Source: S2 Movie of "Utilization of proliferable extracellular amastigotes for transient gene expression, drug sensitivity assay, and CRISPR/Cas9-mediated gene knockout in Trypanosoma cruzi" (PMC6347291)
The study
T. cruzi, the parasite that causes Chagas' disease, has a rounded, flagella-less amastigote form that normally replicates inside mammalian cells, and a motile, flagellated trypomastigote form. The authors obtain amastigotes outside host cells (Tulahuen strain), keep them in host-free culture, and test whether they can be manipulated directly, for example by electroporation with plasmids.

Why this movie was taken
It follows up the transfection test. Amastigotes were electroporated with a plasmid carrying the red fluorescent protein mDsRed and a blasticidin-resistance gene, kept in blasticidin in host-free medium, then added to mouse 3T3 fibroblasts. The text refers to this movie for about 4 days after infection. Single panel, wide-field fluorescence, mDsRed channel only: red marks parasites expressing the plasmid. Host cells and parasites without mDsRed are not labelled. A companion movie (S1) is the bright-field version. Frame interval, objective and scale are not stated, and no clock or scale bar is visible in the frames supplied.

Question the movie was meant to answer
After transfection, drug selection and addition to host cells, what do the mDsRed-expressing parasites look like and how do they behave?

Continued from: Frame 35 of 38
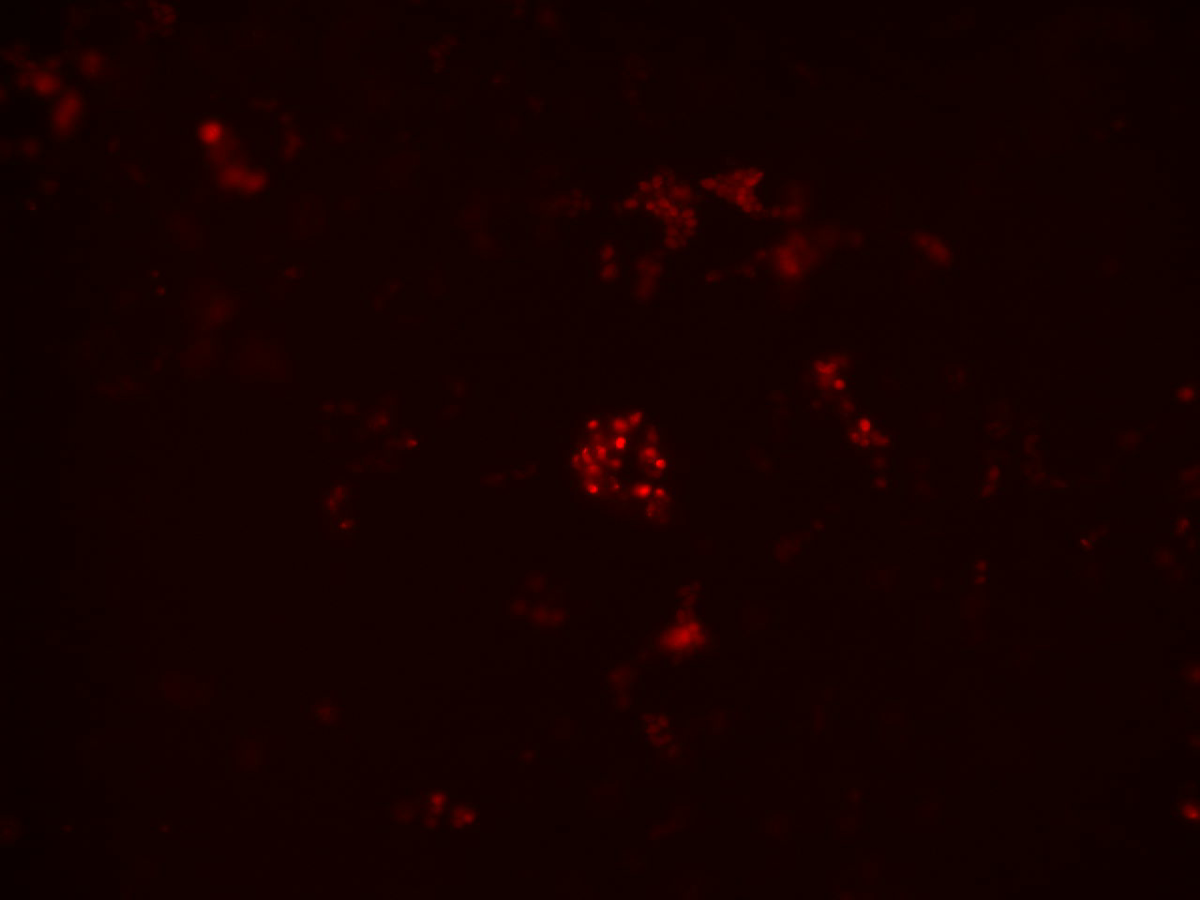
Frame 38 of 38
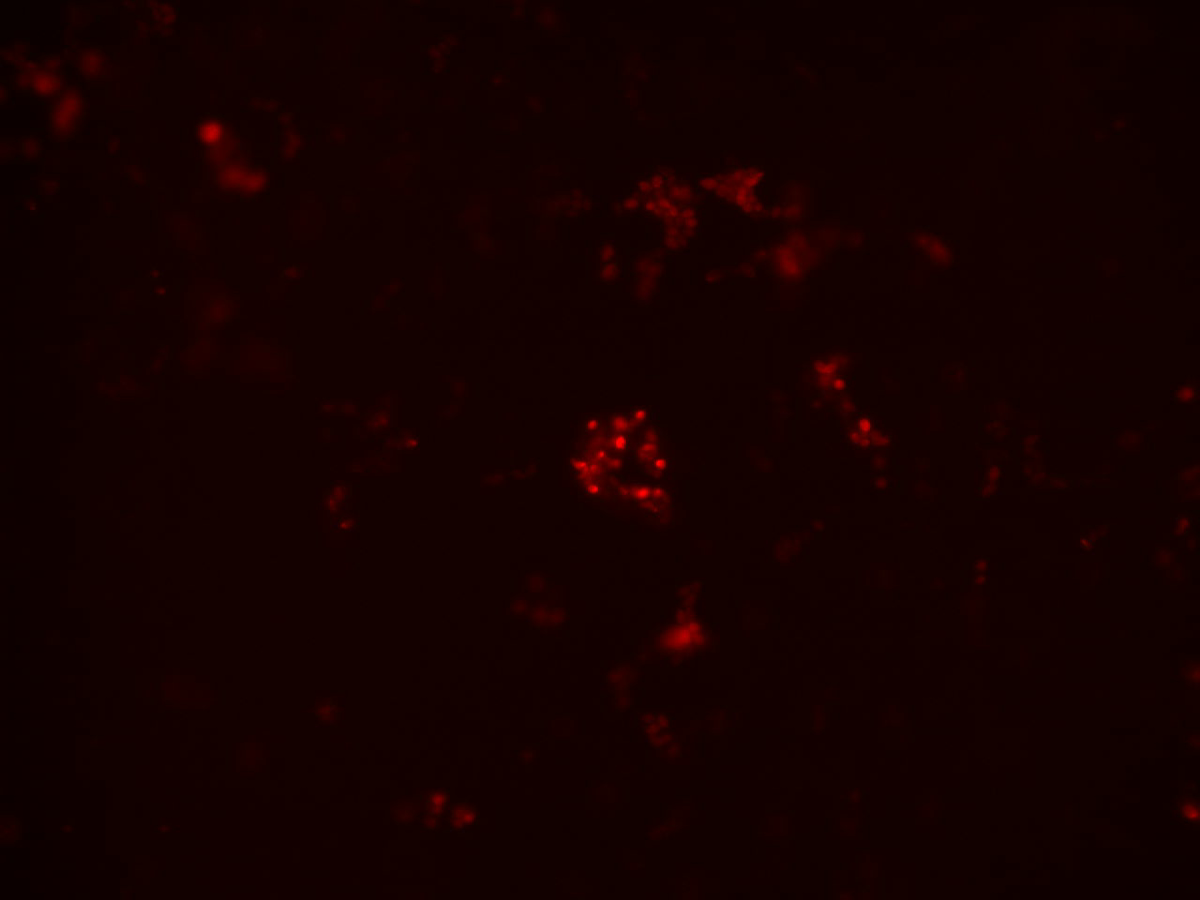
The motile parasites keep turning inside their host to the end of the movie. At the top, the slanting body shortens to a sharp round dot with a faint streak behind it, as expected of an elongated parasite tipping toward end-on. This again shows that a dot need not be an amastigote. On the left, the upright profiles quickly give way to one lying crosswise at the margin and a blurred patch, and the diffuse body at the lower right corner becomes slanting streaks with a faint outer arc. These changes fit wriggling, bending parasites, though focus contributes.

The compact bodies hold their places, and the lower right one shows no pinching, so its apparent extension probably comes from neighbours. The dark area stays clear, and the quiet clusters are unchanged.

Transfected parasites therefore still express mDsRed in groups consistent with infected hosts, and one group contains motile forms, probably differentiating toward trypomastigotes. Flagella, division and escape remain unseen.

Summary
*T. cruzi* amastigotes normally multiply inside a host cell, then differentiate into motile trypomastigotes that leave as the host bursts. About four days after infection, this movie catches a brief stretch of that programme; the frame interval is unknown, so I give frame numbers. mDsRed-expressing parasites lie mostly in groups. Most groups are quiet throughout, and some pack small rounded bodies into angular patches, as expected of amastigotes in spread fibroblasts. One central group is rounded and active from frame 1 to 38; elsewhere only a lone blurred body slowly shifts and changes shape. Elongated parasites in the group turn, bend and overlap, while several compact bodies stay almost fixed. By frame 11 the right-hand profile has changed from hooked to slanting, and by frame 15 it has swung across to the upper compact body. Another parasite slides along the lower margin to a small bulge (frames 10 to 16). By frame 30 a chain lines the upper left margin, and by frame 38 it has dispersed. The group's outline largely holds, and the bright-field companion shows a rounded, packed host at this place, so a host membrane probably confines them. The likeliest reading is differentiating parasites among remaining amastigotes. No division or clear escape is visible.

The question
Partly answered. Frames 1 to 38 show many parasites expressing mDsRed, as compact bodies and elongated forms, mostly in groups consistent with infected cells. Frames 6, 11, 20, 30 and 38 show parasites moving within one group while other groups stay still, which excludes stage drift. Transfected parasites therefore remain fluorescent after selection, and some are motile. The authors title the bright-field companion amastigote-to-trypomastigote differentiation, which fits. In this movie alone, growth inside hosts and differentiation are inferred: host membranes are unlabelled, flagella are unresolved, and neither division nor exit is seen. The movie cannot show what fraction carries the plasmid. In bright field, moving bodies also fill parts of the central host where there is almost no mDsRed, so some parasites there probably do not visibly express it. There is no comparison with untransfected parasites.

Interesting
1. Still and moving parasites share one apparent host (frames 1 to 38). Differentiation may be unsynchronised, as reported in other infected cells, where amastigotes and trypomastigotes can share one host (PMC7112235), or several parasites may have entered at different times. I am fairly sure of the mixed behaviour, but not of stage, since end-on parasites also look like dots. Stage-specific antibodies, a flagellar marker and fast three-dimensional imaging would test this.

2. The stationary compact bodies are often brightest (frames 1 to 38), although a dimmer central one is just as still. Plasmid copy number or expression may differ with stage or between siblings, but thickness and focus could explain it; confidence is low. A co-expressed reference fluorophore and plasmid counts in sorted parasites would help.

3. A dark central area stays mostly free of mDsRed. In the bright-field companion, a smooth oval about two parasites wide sits there motionless while everything around it moves, which supports a host nucleus, perhaps a compressed one, although a vacuole is possible; confidence is moderate. The lower right compact body moved stepwise toward the lower margin, by nearly twice its width in all, so the dark area widened beyond the oval into a zone where bright field shows moving bodies. That part probably holds parasites without visible mDsRed. A live DNA stain and a host membrane label would decide.

